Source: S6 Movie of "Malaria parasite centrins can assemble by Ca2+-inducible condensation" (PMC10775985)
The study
The authors make centrins, small calcium-binding proteins found at centrosomes, from the malaria parasite Plasmodium falciparum and other species in E. coli, and test in purified solutions and in blood-stage parasites how these proteins behave and what calcium does to them.

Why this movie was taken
It belongs to a set of test-tube films of single centrins. There are no cells here, only purified P. falciparum centrin 3 (PfCen3) at 193 µM in 50 mM BisTris buffer, pH 7.1, at 37°C in a plate well. Calcium chloride (2 mM) was added first, then EDTA (10 mM), which binds calcium and takes it away from the protein. The plate was briefly taken off the microscope for additions. Single grey transmitted-light panel (the methods describe DIC); no fluorescent marker is shown. The printed clock gives approximate time after EDTA, from 30 to 60 s, over 31 frames, about 1 s apart. The field is 50 x 50 µm; no scale bar.

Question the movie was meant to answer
What does a calcium-treated PfCen3 solution look like after EDTA is added, and does anything in it change over this time?

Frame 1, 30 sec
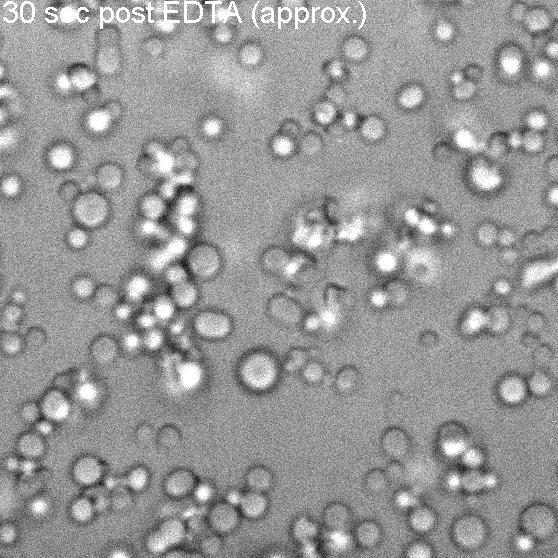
The system is a single purified protein, PfCen3, in buffer. Centrins are small EF-hand proteins: calcium binding typically shifts their shape and exposes hydrophobic surface, which favours contacts with partners or with other centrins. In the parasite, they sit at the centriolar plaque, which organises the mitotic spindle. Here 2 mM calcium exceeds what 193 µM of a protein with at most four EF-hands could bind, and 10 mM EDTA is in turn a fivefold excess over calcium. The experiment therefore asks whether PfCen3 assemblies need calcium to persist, or hold together once it is removed.

At about 30 s after EDTA, PfCen3 is still widely condensed. Many smooth, round bodies, roughly 1–4 µm across, stand out from the solution because protein-dense material refracts light differently. Their roundness suggests liquid-like droplets shaped by surface tension, and a few oval or paired ones could be partway through fusing, though one frame cannot show that. Others sit in irregular chains and clumps, either droplets in contact or less fluid aggregates. Differences in brightness probably reflect height relative to focus as much as protein density. Without a frame from before EDTA, I cannot tell whether dissolution has already begun.

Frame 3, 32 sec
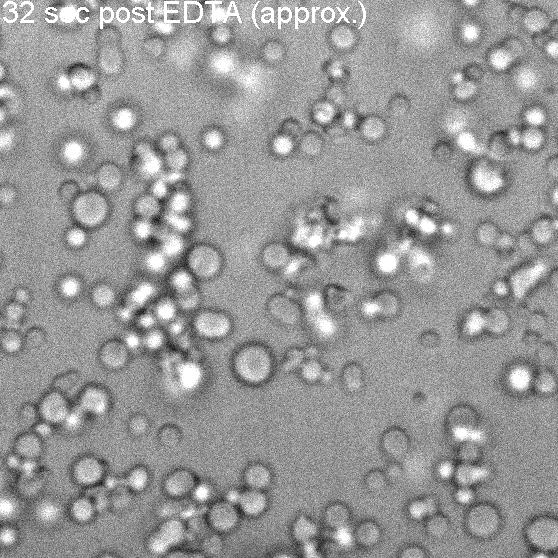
PfCen3 remains condensed over these two seconds. The large round bodies keep their diameters, so no dissolution shows yet. Incomplete EDTA mixing, slow escape of calcium or protein from the dense phase, or contacts that no longer need calcium could all explain this.

What changes is mainly position. Some isolated bodies move by 1–2 µm, about what Brownian motion allows for micrometre-sized spheres in water, perhaps with leftover flow from the addition. Others stay put, probably settled on or stuck to the well bottom. Brightness shifts fit movement through focus.

The long chain loosens locally: what looked like a short rod becomes two separate spheres. At least part of that clump is therefore weakly touching droplets rather than one rigid aggregate, while the granular central clump holds its shape. The broad oval body has not rounded up, so if it is a fusing pair it relaxes slowly, implying viscous or gel-like material; two overlapping or surface-pinned droplets are alternatives. I see no clear fusion.

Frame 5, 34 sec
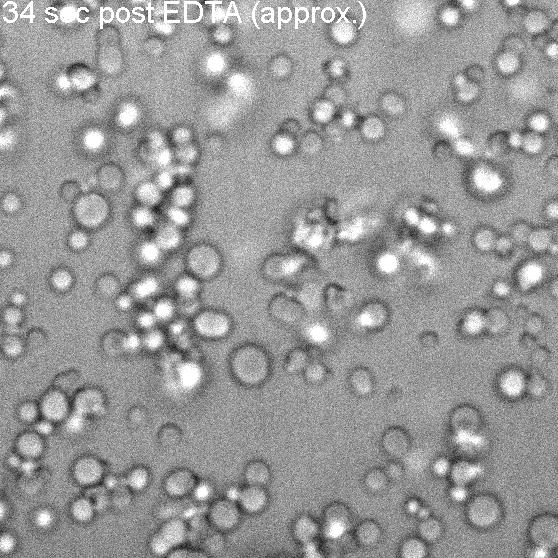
PfCen3 stays condensed, and the widest round droplets keep their diameters, so 34 s after EDTA there is still no general dissolution. The chain keeps loosening. Its upper half shifts by up to about 1 µm while its lower half stays nearly fixed, opening a gap between them, and the members of the upper half now separate into individual spheres. The droplets are therefore held by weak contacts, which Brownian motion could pull apart; calcium loss might also weaken them, but this movie has no control for that.

Some droplets may be merging. Just below the central clump, a pale round droplet moves against its brighter neighbour, and from about 33 s the two share one capsule-like outline. An angular body near the edge also becomes compact and rounded within two seconds. Coalescence would mean a fairly fluid interior, but overlap or tumbling could look the same, and the broad oval still has not relaxed. The droplets may thus differ in fluidity or pinning.

One isolated droplet beside the chain fades to a faint ring, while others brighten, so it more likely left focus than dissolved.

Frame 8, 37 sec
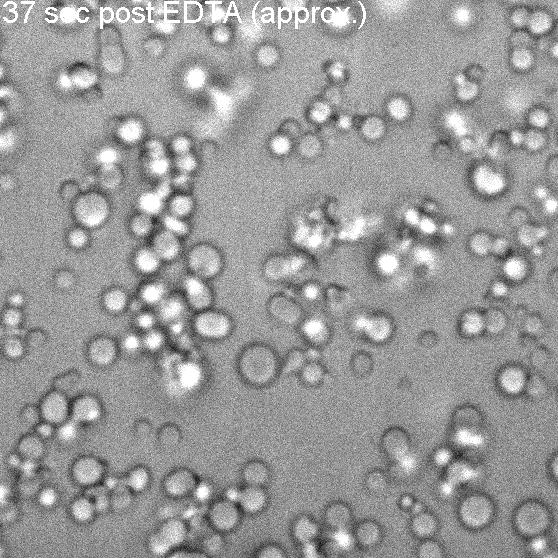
PfCen3 is still condensed at 37 s. The broadest round droplets keep their diameters of 3–4 µm even where they drift, so the dense phase shows no measurable loss of protein. An isolated droplet left of the chain fades, but its neighbour brightens, and another beside the chain's upper end brightens and dims again. Movement through focus explains this better than dissolution.

The chain stops loosening: its upper half moves back by nearly 1 µm toward the lower half, with its members largely keeping their arrangement. Its droplets therefore hold together well enough to move as a group, and the earlier gap should not be read as progressive disassembly. Slow flow or Brownian motion probably drives this.

Contact does not quickly become fusion. A small droplet near the central clump shifts outward on its larger partner and both stay distinct, while the broad oval remains elongated. The formerly angular body stays compact and round, compatible with coalescence but also with a pair turned end-on.

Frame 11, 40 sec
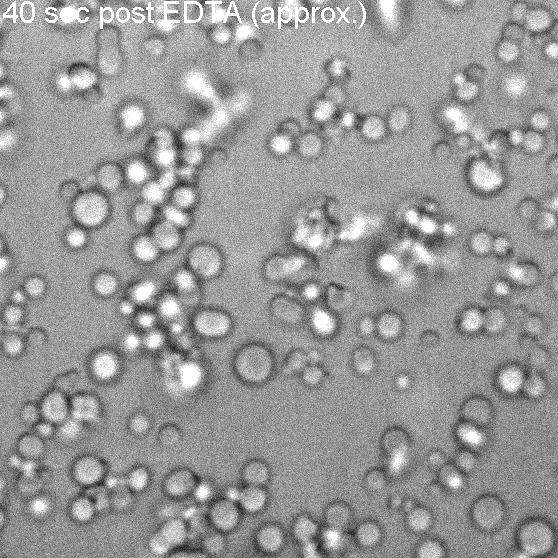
PfCen3 stays condensed at 40 s: the broad droplets keep their diameters, so ten seconds of filming with EDTA present shows no measurable shrinkage. The droplets instead exchange neighbours. A bright droplet left of the chain slides off its paler partner and travels about 3 µm to sit against the chain, a distance Brownian motion can cover at this size. It stays round there, so any contact has not led to fusion within a second or so. The chain's upper half shifts away again by about 1 µm, reopening the gap and confirming a loose, back-and-forth link.

Several apparent merged shapes resolve into separate spheres, including an elongated body in the chain's lower half and a cluster toward the lower right, while a round body near the right edge now looks like a pair. Stacking or tumbling therefore weakens my earlier suggestion of coalescence. The isolated broad oval beside the chain still has not relaxed, which fits a slow, viscous interior or pinning.

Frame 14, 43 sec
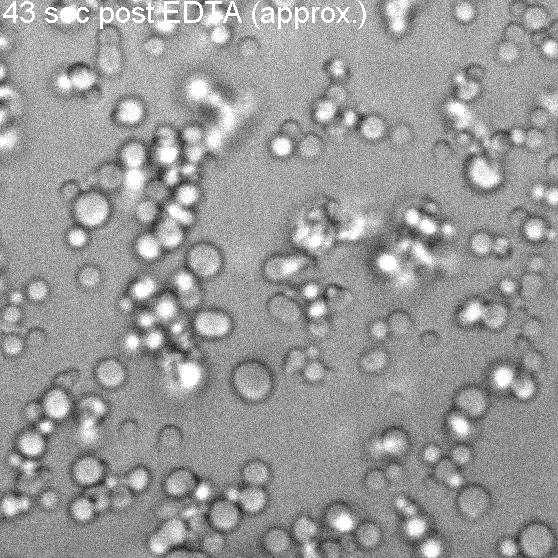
PfCen3 remains condensed, with no general shrinkage 13 s into the recording: even the broad droplet below the chain keeps its diameter of about 3.5 µm while drifting about 1.5 µm. Either calcium removal has not reached the contacts holding the dense phase together, or those contacts can persist without it.

The droplets keep changing neighbours without merging. The bright droplet that had joined the chain moves on along its side within a second, and a chain member shifts outward to sit directly beside it. Toward the lower right, a bright droplet swings from below its larger, paler partner to its side, as expected for weak adhesion with room to roll. Below the central clump, an elongated bright body resolves into two spheres, again favouring overlap over fusion.

The broad oval has still not rounded up. An isolated droplet left of the chain dims as it drifts, probably by leaving focus.

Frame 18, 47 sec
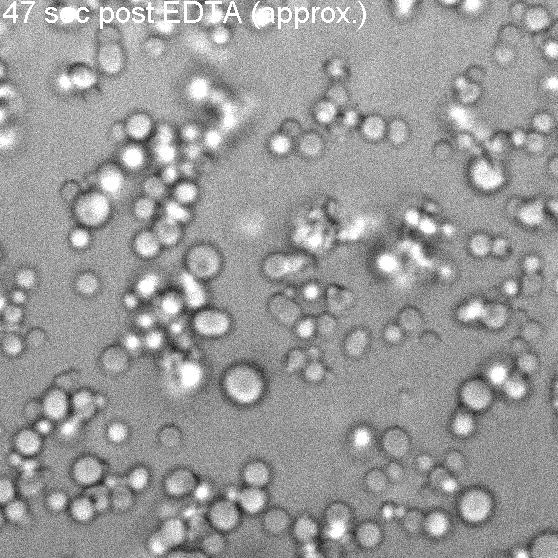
PfCen3 remains condensed 47 s after EDTA. The broad droplet below the chain and another at lower right brighten but keep diameters of about 3.5 and 3 µm, which points to movement through focus rather than protein gain or loss.

Droplets keep trading contacts. An isolated one left of the chain drifts about 1.5 µm to its upper end, and a bright chain member swings left over a paler neighbour. These now line up toward the large droplet on the left. The pale neighbour's outline does not visibly enlarge, so stacking is likelier than fusion. At lower right, a bright droplet separates cleanly from its partner.

A small oval body right of the trio below the central clump moves about 2 µm and reorients while staying elongated. If it is a single body, surface pinning cannot explain its shape, which favours a viscous or gel-like interior. A bright-and-pale pair in the chain's lower half now shares a club-shaped outline that has not rounded up over about 3 s, so it is either slow coalescence or overlap.

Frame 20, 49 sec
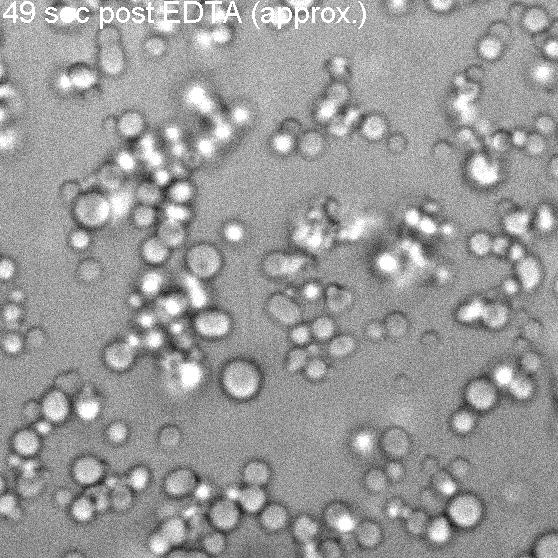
PfCen3 stays condensed at 49 s. The broad droplets beside and below the chain keep their diameters, and the one at lower right does too while drifting about 1 µm, so there is still no measurable net loss of protein.

The bright droplet that had swung over a paler neighbour slides about 2 µm to the flank of the large left-hand droplet. It uncovers the neighbour, still round, which supports stacking over fusion. The smear at the chain's upper right resolves into separate spheres. A bright sphere comes into view right of the chain, close to an earlier haze, so it probably drifted or settled into focus rather than newly condensed.

The small oval drifts about 1.5 µm toward the trio and turns through roughly a right angle, still elongated. That again excludes surface pinning, though two droplets stuck together remain possible. The club-shaped body and broad oval have not relaxed. Near the right edge, an oval replaces two round outlines, but with a small sphere now beside it, rearrangement is as likely as coalescence.

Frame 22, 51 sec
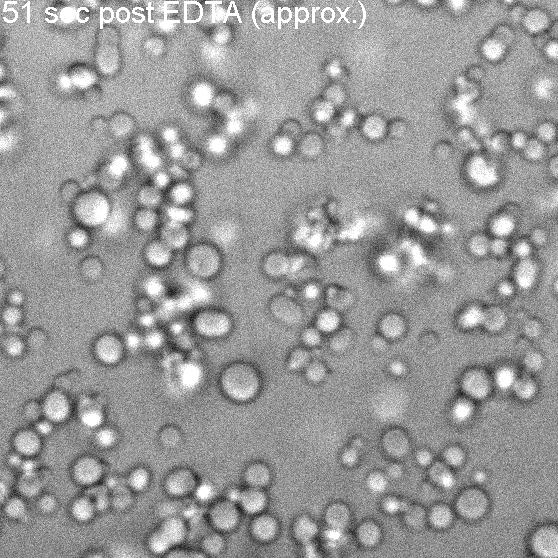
PfCen3 stays condensed at 51 s. The broad droplet below the chain, the large one on the left and the one at lower right keep diameters of about 3 to 3.5 µm while brightening or dimming, so the dense phase still shows no measurable protein loss.

The bright sphere right of the chain becomes a wide, faint haze within a second. It blurs without first shrinking, which fits drift out of focus rather than dissolution, as does the fading of the droplet on the large left-hand droplet's flank.

A bright body that looked single at lower right turns into two small spheres while moving about 1.5 µm, so it was probably a stacked pair, and contact again has not meant fusion. The rod at the chain's upper end looks like a bright and a pale sphere at 50 s but shares one outline again at 51 s, as overlapping or adherent droplets would when they tilt. Another droplet drifts about 1 µm from the chain's lower left side, still round. The broad oval has not relaxed.

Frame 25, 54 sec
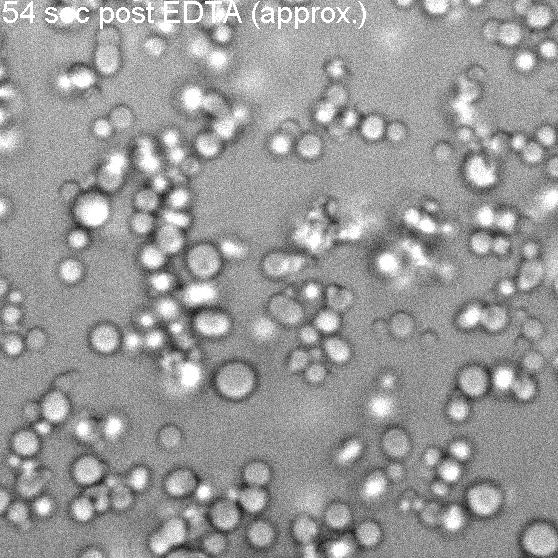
PfCen3 remains condensed at 54 s: the large droplet on the left and the broad ones beside and below the chain keep their diameters, so EDTA still produces no measurable shrinkage. More bodies now lie in focus than at 51 s, while a settled droplet at lower left keeps its size and sharpness. Suspended droplets therefore probably reach the imaged layer by settling or drifting; dissolution would thin the population.

The haze right of the chain sharpens into a compact bright body about 1.5–2 µm away, next to the broad droplet. This strengthens the view that the earlier bright sphere left focus rather than dissolved. Another haze, toward the lower right, sharpens into a bright sphere within about two seconds, most likely also by moving into focus, since no growth from a small nucleus is seen.

Contacts continue to rearrange. Near the right edge, a bright body and its paler neighbour become two clear spheres, and the smear in the chain's lower half gives way to separate spheres and one short rod. The capsule below the central clump keeps the shared outline it has had since about 33 s, so that pair neither separates nor rounds up. The broad oval has still not relaxed.

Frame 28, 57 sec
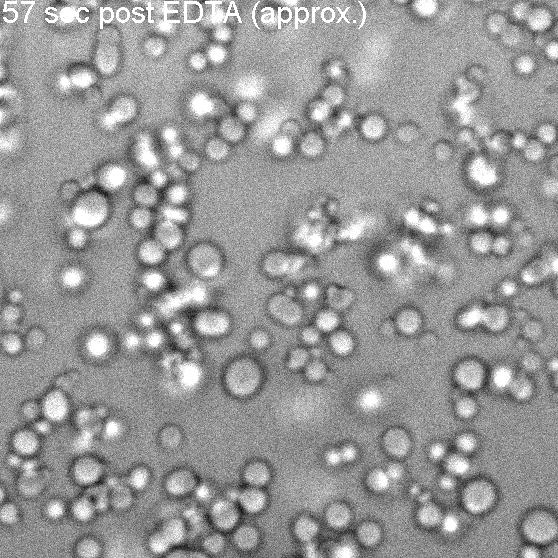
PfCen3 remains condensed at 57 s. The large left-hand droplet and the broad ones beside and below the chain keep their diameters, even as the last drifts about 0.7 µm, so there is still no sign that EDTA is drawing protein out of the dense phase.

Droplets continue to meet and part. At lower right, a short rod and a bright oval each resolve into two spheres, as does the merged group above the chain's upper right, again favouring overlap. Upper left of the chain, a bright sphere and its paler neighbour close up into one club-shaped outline within the last second, too recently to distinguish contact from fusion. In the chain's lower half, the rod tilts toward a neighbouring sphere and lines up with it.

The capsule below the central clump has not visibly shortened in more than 20 s since its outline formed, which argues against quick coalescence. The small oval by the trio now looks round; since it was tumbling earlier, an end-on view is as likely as relaxation. The broad oval remains elongated.

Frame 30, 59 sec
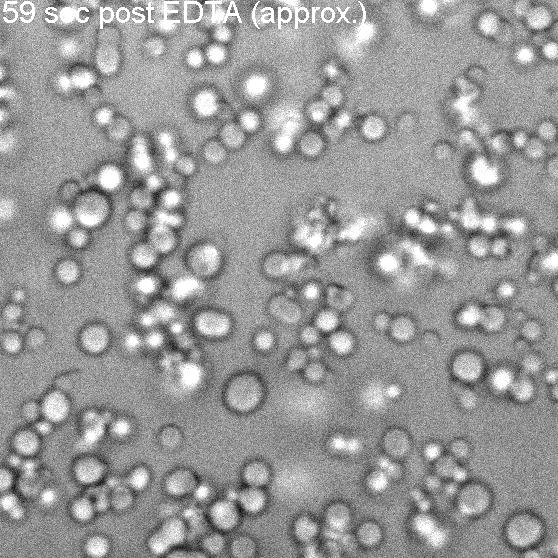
PfCen3 remains condensed at 59 s. The broad droplet below the chain drifts about 1.4 µm yet stays round and about 3.5 µm wide, and the large left-hand droplet also keeps its size. Nearly 30 s of filming therefore shows no measurable shrinkage, although slower dissolution remains possible.

Pairs again separate instead of coalescing. The club-shaped pair upper left of the chain splits into a bright and a paler sphere. At lower right, two spheres blend into one oval for about a second and then appear as two, so shared outlines can be fleeting overlap. A bright sphere emerges at the large left-hand droplet's flank, probably having rolled over or behind its neighbours. The rod in the chain's lower half breaks into an oval body and smaller spheres, consistent with weak adhesion.

A haze above the chain sharpens into a sphere while a bright sphere elsewhere blurs, as expected for suspended droplets crossing focus. The capsule below the central clump and the broad oval still have not relaxed, so they may be viscous or simply adherent pairs.

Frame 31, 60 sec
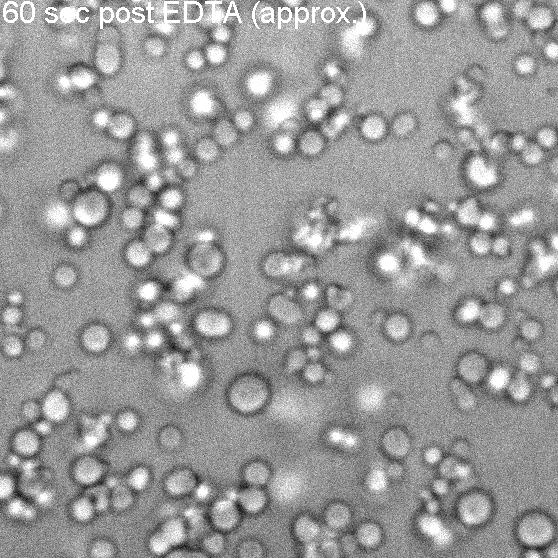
PfCen3 is still condensed at 60 s, when the movie ends. The broad droplets below the chain and at lower right drift by about 0.5–1 µm but keep their diameters, so the protein-dense phase shows no measurable loss over these 30 s with EDTA present. More bodies are in focus than at 30 s, probably because suspended droplets have settled or drifted into the imaged layer.

The last second again shows contact without fusion. The bright patch over the broad droplet beside the chain slides off to its upper rim as a separate small body, leaving the larger outline unchanged. It was therefore probably a droplet above or below, not denser protein inside. A faint droplet at upper right becomes a sharp sphere, most likely by entering focus.

The capsule below the central clump and the broad oval remain elongated, so slow relaxation or simple adhesion is still unresolved. Contacts that need no calcium, slow dissolution and incomplete mixing all remain possible; separating them would need longer filming and a pre-EDTA view of this field.

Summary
PfCen3 is an EF-hand protein, and calcium binding is thought to open centrins and expose hydrophobic surface; human centrin 2 and Toxoplasma centrin 1 self-assemble with calcium [PMC8622359]. In this calcium-treated, EDTA-quenched solution, PfCen3 is widely condensed at 30 s into round, droplet-like bodies about 1–4 µm across, alongside irregular granular clumps.

From 30 to 60 s the condensed state persists. The broad droplets beside and below the chain, and the large one on its left, keep their diameters. In-focus bodies become more numerous, by roughly 10–30% depending on how they are counted, mostly after about 50 s. As hazes sharpen into spheres without visible growth, suspended droplets are probably settling or drifting into the imaged layer. Mobile ones wander, probably through Brownian motion or residual flow, while others stay fixed, probably on the well bottom.

Neighbours are exchanged continually: the chain opens by 34 s, partly closes at 37 s and reopens at 40 s, and many apparently merged pairs later separate. The broad oval never rounds up, and I saw no unambiguous fusion. The dense phase is therefore weakly adhesive on its surface and may be viscous or gel-like inside.

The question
About 30–60 s after EDTA, the solution is still full of PfCen3 droplets and clumps. Their positions, contacts and focus change and more come into view, but the trackable broad droplets do not measurably shrink; compare 30, 47 and 60 s.

The movie answers the descriptive question clearly for this window. It only partly answers what EDTA does: it has no frames before EDTA or during the first 30 s, and no untreated control, so earlier partial dissolution cannot be excluded. The study's calcium-only film of the same protein at 37°C ends with a similar crowd of round, touching bodies, but I could not match it to this field. A diameter loss below about 10%, roughly a quarter of the volume, could also escape notice. Calcium-independent contacts, slow dissolution and incomplete mixing all remain possible.

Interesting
1. Contact rarely, if ever, leads to fusion. The broad oval stays elongated throughout, and a capsule-like body below the central clump keeps its shared outline from about 33 to 60 s. EDTA need not be the cause: in the calcium-only PfCen3 film, a joined pair also stayed elongated for over 40 s, whereas two touching HsCen2 droplets in another film of the study developed a broad bridge within about 10–15 s. The interior may be viscous or gelled, or these may be adherent pairs. Persistence is certain, its cause is not. Test with FRAP, optical-tweezer fusion and focal stacks.

2. Smooth droplets coexist with granular clumps that hold their shape. The clumps could be aged or misfolded PfCen3, or adherent tiny droplets. I am confident of the two morphologies, but not of their origin. Test by following labelled protein from calcium addition, varying the delay before EDTA, and seeing which form dissolves.

3. Some bodies stay fixed while neighbours wander: the large left-hand droplet holds its place within about 0.2 µm, while the broad one below the chain roams over 2–3 µm. Glass adhesion could stabilise the fixed ones or hinder rounding. Fixed positions are clear, attachment is probable. Test by comparing passivated and untreated wells, with side-view imaging.

